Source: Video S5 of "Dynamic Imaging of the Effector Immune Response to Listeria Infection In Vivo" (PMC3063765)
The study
The authors use confocal intravital microscopy of the intact, blood-perfused spleen in anaesthetised mice to film how immune cells behave in the subcapsular red pulp during infection with the intracellular bacterium Listeria monocytogenes (Lm).

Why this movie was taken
It is part of the description of innate cell behaviour at sites of bacterial growth (Lm foci). A LysM-EGFP mouse was infected 48 hours earlier with 2.5×10^5 Lm-RFP. Green: LysM-EGFP+ myelomonocytic cells (neutrophils and monocytes, which cannot be told apart by EGFP level in infected mice). Red: Lm-RFP, bacteria expressing TagRFP from the actA promoter, which is active only once they are in the host cell cytosol. A faint blue-purple signal is not labelled. Single panel; the white filled arrow, open arrow and two circles were added by the authors and are not explained in the caption. The printed clock runs from 0 to 29 min 30 s, about 30 s per frame (60 frames). Scale bar 100 µm.

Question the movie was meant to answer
How do LysM-EGFP+ cells move, inside and around a focus of Lm-RFP, and does their movement have any relation to the bacteria?

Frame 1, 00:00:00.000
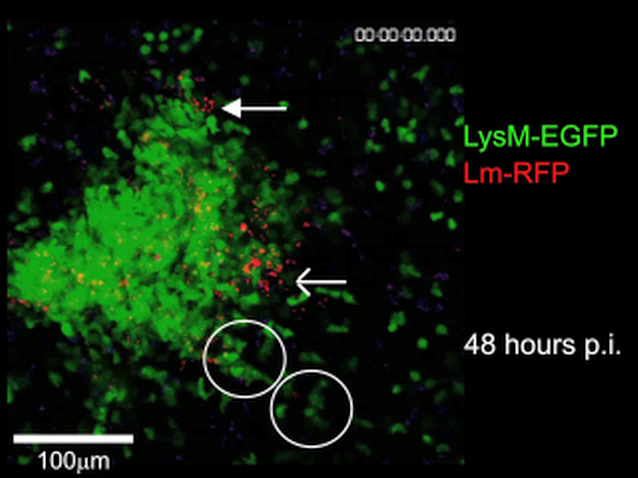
Two days after infection, myelomonocytic cells have massed around *Listeria* in the splenic red pulp, forming a dense focus roughly 200 µm across. Here blood normally percolates slowly through an open meshwork, where resident phagocytes filter out microbes and neutrophils and monocytes are close at hand. From other work, *Listeria* escapes the phagosome with listeriolysin O, multiplies in the cytosol and uses ActA to ride host actin into neighbouring cells. Lm-RFP therefore marks bacteria that have reached a host cytosol, although the stable protein could outlast that stage or even the bacterium's death.

In the core, LysM-EGFP+ cells are packed so tightly that their outlines merge, and many Lm-RFP puncta overlap them, so bacteria probably lie inside or against these phagocytes. Denser bacterial clusters sit at the margin, near both arrows, where EGFP+ cells are sparser. Those bacteria may occupy EGFP-negative host cells or lie where phagocytes have not yet closed in. Farther out, EGFP+ cells are scattered singly, some rounded and some elongated, as crawling leukocytes often are.

The recording asks whether packed and scattered cells move differently, and whether bacteria draw them in or hold them. One frame shows accumulation, but not whether cells arrive, stay or leave.

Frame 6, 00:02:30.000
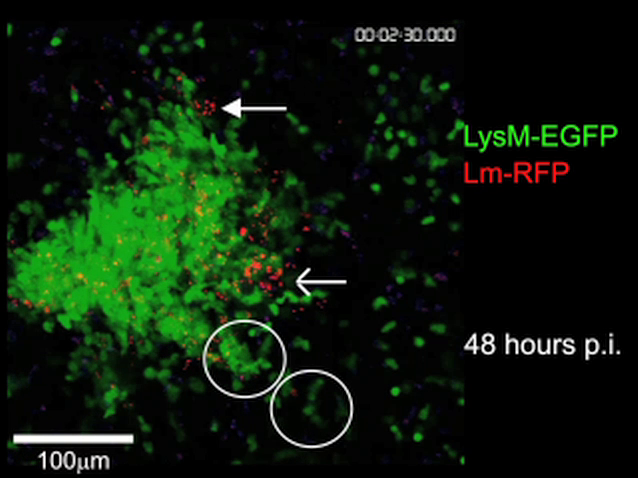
Myelomonocytic cells crawl inward around a bacterial population that stays almost in place. Of about 40 LysM-EGFP+ cells that can be followed outside the focus, 12 approach it and none clearly recede, while the Lm-RFP clusters at both arrows largely keep their pattern, so tissue drift cannot explain the movement. One cell covers about 30 µm toward the nearer circle at 12-13 µm/min, a fast pace for actomyosin-driven leukocyte crawling. In that circle, EGFP+ cells draw together into a patch almost continuous with the focus, so local attraction is more likely than chance encounters.

Just outside the open-arrow cluster, elongated EGFP+ cells shift inward and begin to line the cluster's lower edge. In the outer circle, an EGFP+ cell passes the small Lm-RFP spot at about 2 min and moves on, leaving the spot brighter but no gathering. The cell may have deposited bacteria or merely passed them as they came into focus.

Steady bacterial clusters beside moving leukocytes suggest that many bacteria sit in sessile or arrested host cells. EGFP+ cells thin near the filled arrow, so nearby bacteria do not always draw phagocytes in at once.

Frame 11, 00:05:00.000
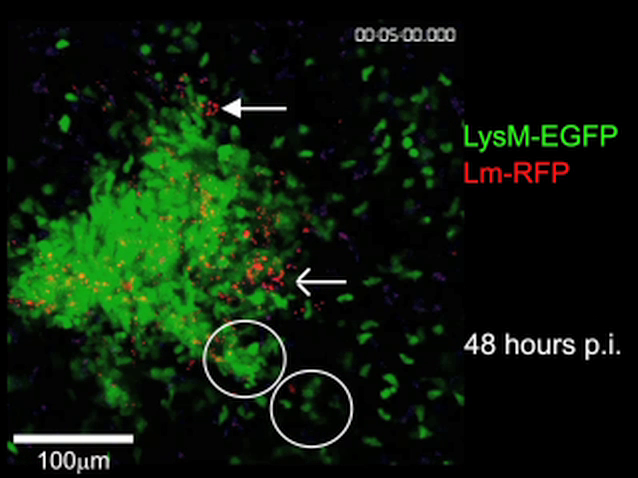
Mobile myelomonocytic cells are feeding tight local groups, while the bacteria beside them barely move. In the circle nearer the focus, a rounded LysM-EGFP+ cell elongates within about a minute and merges with the patch, which spreads from about a third to more than 40% of the circle by 5 min. This favours real local assembly over a momentary encounter. Such clustering is compatible with relayed signals such as LTB4, described for neutrophil swarms in other tissues [PMC9038224], or with adhesion to an infected host cell, but neither is tested here.

Near the open arrow, the chain of elongated EGFP+ cells breaks up as some join the fringe beneath the bacterial cluster, where EGFP signal rises by about half in this interval. Farther out, cells that can be followed again move almost only inward, at up to about 10-12 µm/min.

The EGFP+ tip beyond the filled arrow thins, exposing scattered Lm-RFP puncta, yet EGFP+ cells press onto the inner flank of the arrowed cluster itself from about 4:30. The outer circle holds a few dim, almost motionless EGFP+ profiles and gathers no one. Bacteria therefore lie where many cells converge, but their presence alone does not set the timing.

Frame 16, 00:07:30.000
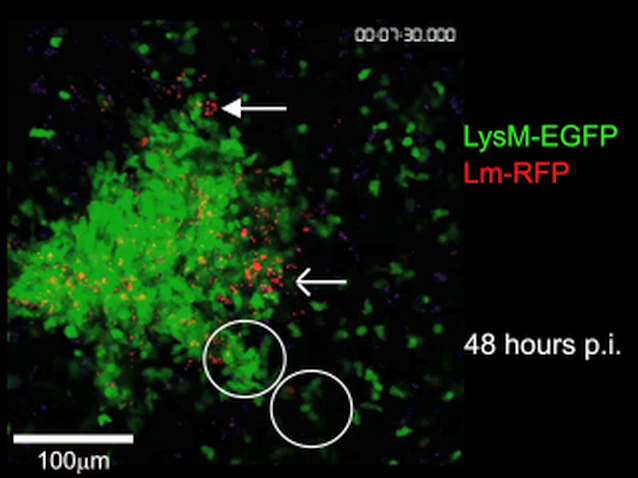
Individual myelomonocytic cells keep crawling toward a multicellular focus that stays fixed. In the nearer circle, the LysM-EGFP+ patch is still filling out: elongated cells add to its outer side by 7:30 and its coverage holds or edges up, so it is a dynamic cluster, not a sealed aggregate. Most Lm-RFP puncta there lie toward the focus rather than at the patch's centre, so leukocyte-derived cues or cell adhesion may matter as much as contact with visible bacteria.

Near the open arrow, one EGFP+ cell advances about 25 µm toward the focus at roughly 10 µm/min, and cells packed beneath the bacterial cluster begin to overlap its lowest puncta. Among about 50 cells that can be followed outside the focus, 19 approach and only one recedes, so the inward bias is broad, although many others barely move.

At both arrows, some bacteria form nearly unchanged loops roughly 10-15 µm across, compatible with cytosolic bacteria around the nuclei of stationary host cells, though no host marker confirms this. An EGFP+ cell abuts the filled-arrow cluster without visibly altering it, while the outer circle still gathers no cells.

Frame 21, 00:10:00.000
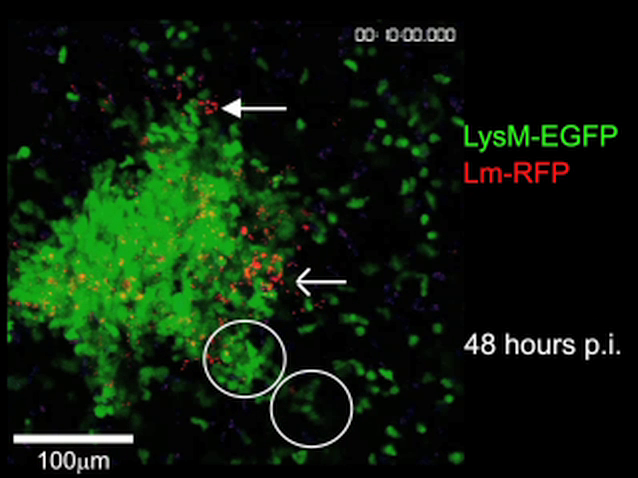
Packed myelomonocytic cells rearrange inside the focus while the nearer-circle gathering reaches its fullest extent. In the core, LysM-EGFP+ cells shift enough to open small gaps, including one on the side toward the open arrow, yet the surrounding Lm-RFP puncta keep much the same pattern. This extends the margin's pattern inward: many core bacteria probably sit in host cells that have stopped moving, with mobile leukocytes squeezing around them. Overlap with EGFP therefore does not prove that a moving phagocyte carries them.

In the nearer circle, EGFP+ cells cover about half the area by 10 min, up from about a fifth at the start, so net arrival has outweighed departure until now. Inward traffic outside the focus is weaker than before, with about twice as many cells approaching as receding. On the flank opposite the open arrow, the edge loosens, and a small separate EGFP+ cell curls and turns beside it, so a motile cell near the focus need not enter it.

The outer circle still shows no build-up; its dim EGFP+ profiles have hardly moved in ten minutes, unlike crawling cells elsewhere. At the filled arrow, the bacterial cluster remains as EGFP+ cells over its flank thin again.

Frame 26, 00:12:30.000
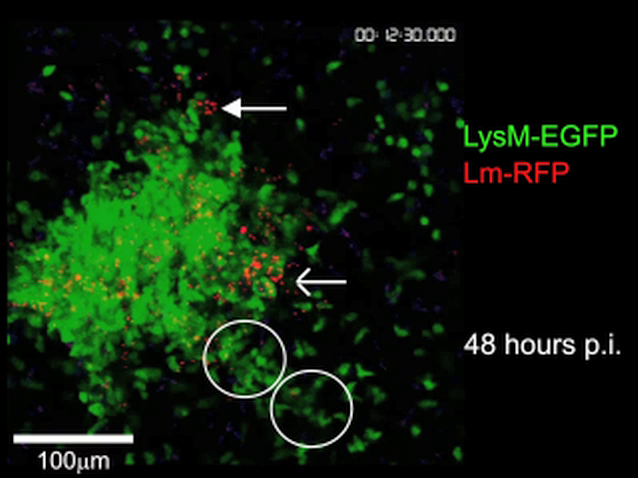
Two small gatherings of myelomonocytic cells, about 70 µm apart, now change in opposite directions. In the nearer circle, the LysM-EGFP+ cluster loosens from about 11 min into separate cells with gaps between them, while its Lm-RFP puncta remain at the side facing the focus. Loss of a short-lived cue or of cell-cell adhesion would explain this better than bacterial clearance.

In the outer circle, EGFP+ cells become more numerous from about 11 min, forming a loose, branching group around the dim EGFP+ profiles that had stayed put there. A small Lm-RFP spot lies about 15 µm to one side and by 11:30 overlaps EGFP, so a phagocyte has probably contacted or covered it; uptake is unproven. Even a few bacteria might seed recruitment, but the immobile EGFP+ cell, if damaged or dying, could do the same. Cells may pass between the circles, though at least one appears to come from the far side.

At the open arrow, an EGFP+ cell rounds up so that several of the lower Lm-RFP puncta lie within its outline, without dispersing them. This looks like engulfment or close wrapping, but one focal plane cannot tell a cell around bacteria from a cell above them.

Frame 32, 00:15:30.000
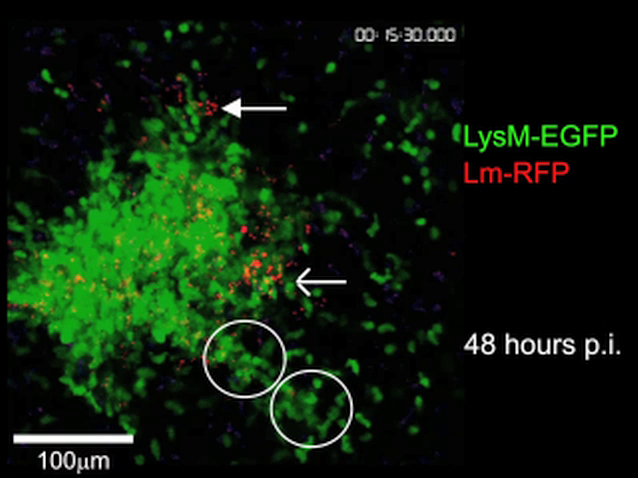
Myelomonocytic cells are now building up the outer gathering while the nearer one loosens further. In the outer circle, separate elongated LysM-EGFP+ cells draw together and, in a sharp step between 15:00 and 15:30, their coverage about doubles to form a nearly continuous patch, brightest on the side facing the nearer circle. The patch grows where the immobile, dim EGFP+ profiles lay, and the small Lm-RFP spot stays at its edge. Bacteria, or the cell holding them, may have started the gathering, but a cue from the immobile cell would fit its position better, with arriving leukocytes then amplifying it.

In the nearer circle, the half toward the junction dims by about a quarter, leaving EGFP+ cells beside the core-facing Lm-RFP puncta and a thin band leading toward the outer patch. Some cells probably relocated along this band, though individual crossings cannot be traced through the crowd. Shifting out of the focal plane could add to the loss.

The core persists, and bacteria at both arrows largely keep their arrangement, although the EGFP+ tip near the filled arrow frays into separate cells. Recruitment thus shifts over minutes while visible bacteria barely change.

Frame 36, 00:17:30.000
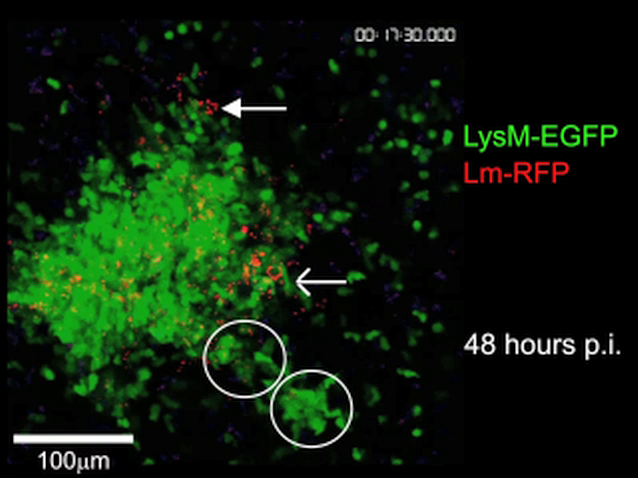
Myelomonocytic cells in the outer gathering now converge and pack together, much like a small swarm. In the outer circle, the loose network of LysM-EGFP+ cells becomes a set of elongated cells arranged like spokes by 16:30, then a compact, brighter cluster roughly 45 µm wide by 17:30, its coverage nearly doubling in two minutes. One cell outside the circle appears to crawl about 20 µm to the cluster's rim in about two minutes (roughly 10 µm/min). That pace is no faster than cells elsewhere, and cells around the circle lean toward it no more than they did earlier, so the jump in density need not mean a longer-range signal. Inward elongation of many cells at once still favours a shared local cue. Relayed LTB4 or chemokines would suit it, but are untested.

The small Lm-RFP spot stays off-centre, overlapping EGFP near the cluster's edge, with no visible bacterial growth. Leukocyte signals or a damaged cell may therefore matter more than bacterial number.

The nearer circle keeps thinning in its middle, but EGFP+ cells remain beside its core-facing bacteria, and an Lm-RFP doublet becomes visible near its upper edge from about 16:00. At the open arrow, an elongated EGFP+ cell lies along the bacterial loop without dispersing it.

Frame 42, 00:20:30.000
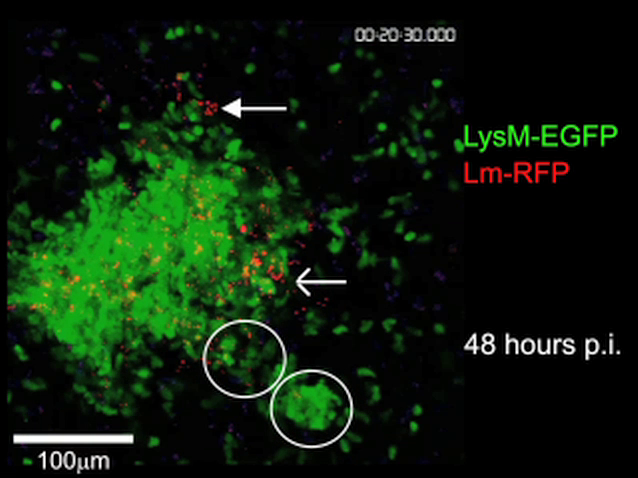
Myelomonocytic cells in the outer gathering have moved from recruitment to consolidation. The spoke-like LysM-EGFP+ cells at its rim draw in or shorten, turning the star-shaped cluster into a rounder, tightly packed one by 20:30, still about 45 µm wide. Compaction without clear widening suggests that cells already there are tightening their contacts, probably through adhesion and continued inward attraction, while new arrivals add less.

The nearer circle now gives better evidence of exchange: an elongated EGFP+ cell on its outer side crawls roughly 10-15 µm to the junction between the circles by 19:00, although its final entry into the cluster is lost in the crowd. EGFP+ cells beside the core-facing bacteria remain.

At the open arrow, the elongated EGFP+ cell closes onto the bacterial loop by 18:30 and lies over its rim. Lm-RFP alone keeps the same open, U-shaped outline, so overlap with the phagocyte, not deformation of the host cell, best explains why the loop looks altered. EGFP signal over this cluster is now well above its level at the start, so phagocytes are steadily closing in on the densest bacteria. Lm-RFP at the filled arrow persists as EGFP+ cells thin nearby.

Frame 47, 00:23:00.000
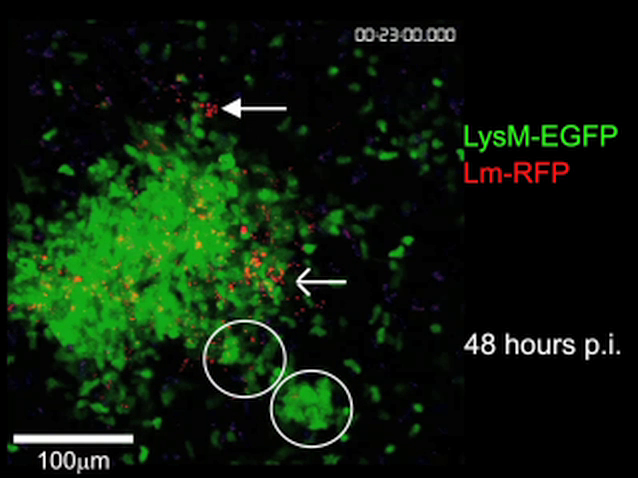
The outer swarm-like gathering of myelomonocytic cells has reached a plateau: its LysM-EGFP+ cells stay packed at about 45 µm across from 20:30 to 23:00, with only a slightly lobed rim. Arrival and departure are probably near balance, or adhesion is holding the cells in place. Its Lm-RFP spot is harder to see beneath the EGFP+ cells but is still faintly present, so this is not evidence of killing.

In the nearer circle, EGFP+ cells remain gathered beside the core-facing bacteria, while the outer-side cells keep rearranging near the junction with the outer cluster. The Lm-RFP doublet near its upper edge now lies in an EGFP-poor gap and has crept several micrometres away from the focus since it appeared, much slower than any crawling leukocyte.

Above the open arrow, an EGFP+ cell crawls about 20-25 µm toward the focus, mostly in two minutes (about 12 µm/min), then rounds up against a few outlying Lm-RFP puncta. Stopping there fits contact with an infected cell, though one arrest could be chance. The bacterial loop is unchanged.

EGFP+ cells remain sparse near the filled arrow while its bacteria persist, so phagocytes can leave before visible bacteria are cleared.

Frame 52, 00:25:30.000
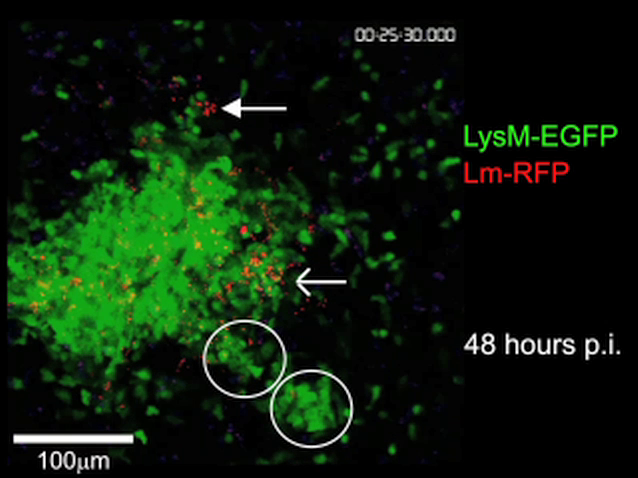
Myelomonocytic cells in the outer gathering nearly hold their plateau while those in the nearer circle reconnect. The outer LysM-EGFP+ cluster stays about 45 µm wide but, from about 25:00, grows more angular and a little dimmer, with small gaps, so packed cells are probably still jostling as adhesion or local cues retain them. Its Lm-RFP signal is clearer again at the core-facing edge, which favours masking over clearance as the reason it had been hard to see.

In the nearer circle, the patch beside the core-facing bacteria spreads toward the cells at the junction, making a loose diagonal band by 25:30. It could carry exchange between the gatherings, but no cell can be traced across.

Above the open arrow, the cell that had rounded up against outlying Lm-RFP puncta meets a second EGFP+ cell by 24:00, and one or both stay beside those puncta to 25:30. The stop thus outlasts its first minute. The main bacterial cluster persists while EGFP+ cells cover more of it. Nearer the core's upper flank, a faint curved string of Lm-RFP puncta becomes clearer from about 24:30, perhaps as passing leukocytes deform infected host cells, though a focal shift could do the same.

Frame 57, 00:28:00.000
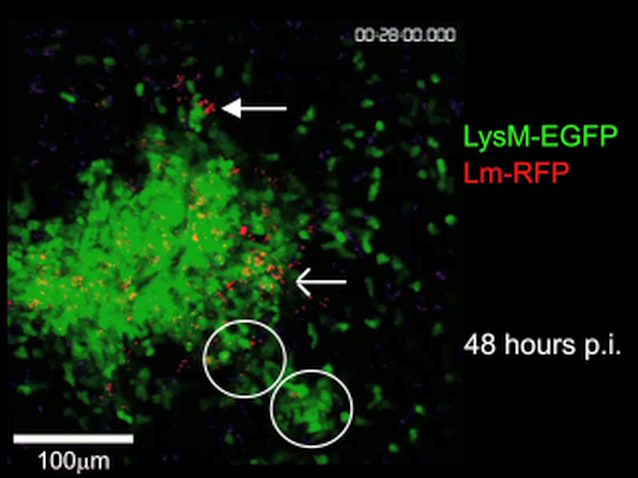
Myelomonocytic cells now loosen both small gatherings again, while the main focus keeps them packed. In the nearer circle, one or more LysM-EGFP+ cells stretch into a thin diagonal strand toward the junction at 26:00, but by 26:30 it shortens and breaks. The remaining bright cells then regroup beside the core-facing Lm-RFP puncta, so the band seen at 25:30 was a brief contact or shape change, not a lasting route between the gatherings.

The outer cluster develops wider gaps and individual cell outlines by 28:00 and loses about a fifth of its coverage, suggesting its plateau is giving way to weaker adhesion or a fading cue, though a focal shift could contribute. Its small Lm-RFP spot is still visible at the core-facing edge, so loosening does not require loss of the bacteria.

Meanwhile, a third, looser gathering has built up outside the focus, between the two arrows, where EGFP signal has more than tripled since the start. Elongated cells there touch end to end beside a few Lm-RFP puncta. Near the core's upper flank, an EGFP+ cell lies beside the brightest Lm-RFP spot without displacing it, and the curved bacterial string has broken up. At the filled arrow, EGFP+ cells again abut the persistent bacteria, so the earlier thinning was not final abandonment.

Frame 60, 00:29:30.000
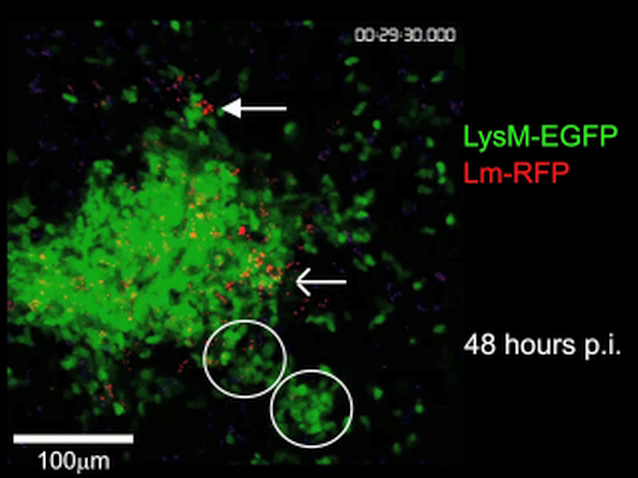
Myelomonocytic cells keep trafficking as the recording ends, and the outer gathering loosens without dispersing. Its elongated LysM-EGFP+ cells become mostly rounded and separately outlined by 29:00-29:30, so their contacts have probably weakened while something still retains them. Its Lm-RFP spot dims, which masking could explain. In the nearer circle, EGFP+ cells fill in toward the junction while others remain beside the core-facing bacteria.

Outside the focus, between the two arrows, the third gathering becomes a branching network of elongated cells. One cell beside it crawls roughly 15-20 µm toward the focus in 90 seconds and rounds up beside outlying Lm-RFP puncta. Below the open arrow, elongated cells meet or reshape near bacteria without closing on them.

The bacterial loop, brightest spot and filled-arrow cluster persist. Over half an hour, cells outside the focus moved mainly inward, and EGFP+ cells came to cover about three-quarters of the densest bacterial cluster, at the open arrow, up from about a third. Bacteria thus mark where phagocytes collect, but local gatherings form and loosen without matching bacterial changes, suggesting additional host-derived cues. No bacterial killing is demonstrated.

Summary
Splenic *Listeria* foci combine nearly stationary infected sites with a mobile population of myelomonocytic cells. At 0 min, LysM-EGFP+ cells already form a packed core holding many Lm-RFP puncta, with denser bacterial clusters at its EGFP-poorer margin. The core persists to 29:30 while its texture and fringe keep changing. Outside, many cells barely move, and the motile ones crawl at roughly 5-13 µm/min, mainly inward: of the cells followed, 66 ended more than 10 µm closer to the focus and 8 more than 10 µm farther away. Phagocytes also close in on the densest bacteria, at the open arrow, where EGFP coverage rises from about a third to three-quarters.

Small gatherings form in sequence. In the nearer circle, cells build up until about 10:00, loosen from about 11:00 and keep thinning to about 20:30, leaving some beside core-facing bacteria. In the outer circle, cells accumulate from about 11:00, pack into a cluster about 45 µm wide by 17:30, hold until about 25:00, then loosen without dispersing. A third, looser one grows between the arrows late on. This resembles neutrophil swarming in other tissues, where released LTB4 and CXCL2 recruit more cells [PMC9038224]; no signal was measured here. Bacterial clusters at both arrows largely keep their arrangement.

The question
The movie answers the question partly. How the cells move is fairly clear: they are packed but rearranging inside the focus, crawl inward with stops around it, and gather and loosen locally (nearer circle, 10:00 versus 20:30; outer circle, 0:00, 15:30, 23:00 and 29:30). A relation to bacteria is supported: cells approach from all the free sides that could be followed, which tissue drift cannot produce, and they progressively cover the open-arrow bacteria. It is not a simple one: the filled-arrow bacteria are abutted, vacated and abutted again, and the gatherings change while visible bacteria barely do. Because most bacteria lie within the focus, attraction to bacteria cannot be separated from attraction to the cells already there. Without depth information or an uninfected comparison in this movie, it cannot show uptake or killing.

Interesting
1. The outer cluster forms around dim EGFP+ profiles that stayed almost motionless for ten minutes, while its only visible Lm-RFP spot lies about 15 µm to one side and was visited at 2:00 without a gathering. A damaged or dying cell may be the trigger. The positions are clear, the cause is a guess. A death reporter and LTB4-receptor blockade would test it. Some arrivals may come from the nearer gathering, about 70 µm away; photoconversion would show this.

2. Lm-RFP clusters stay put for 29:30 despite a reporter of cytosolic ActA expression, and the one doublet seen to shift crept only about 1 µm/min. In an actin-motility study, *Listeria* averaged about 4-6 µm/min [PMC2699634]. These bacteria may be confined, or dead but still fluorescent. Cluster stability is clear, the cause is not. F-actin imaging, viability reporters and *actA* mutants would help.

3. Bacteria at both arrows form loops about 10-15 µm across. They may surround nuclei of host cells: those at the filled arrow start with little EGFP over them, while those at the open arrow become increasingly overlapped by EGFP+ cells. The study's companion movies report Lm-RFP in dendritic cells and non-fluorescent cells at 24 hours, but hosts are unlabelled here. I am moderately sure of the loops, unsure of the host. Nuclear, macrophage and dendritic-cell labels with z-stacks would test this.

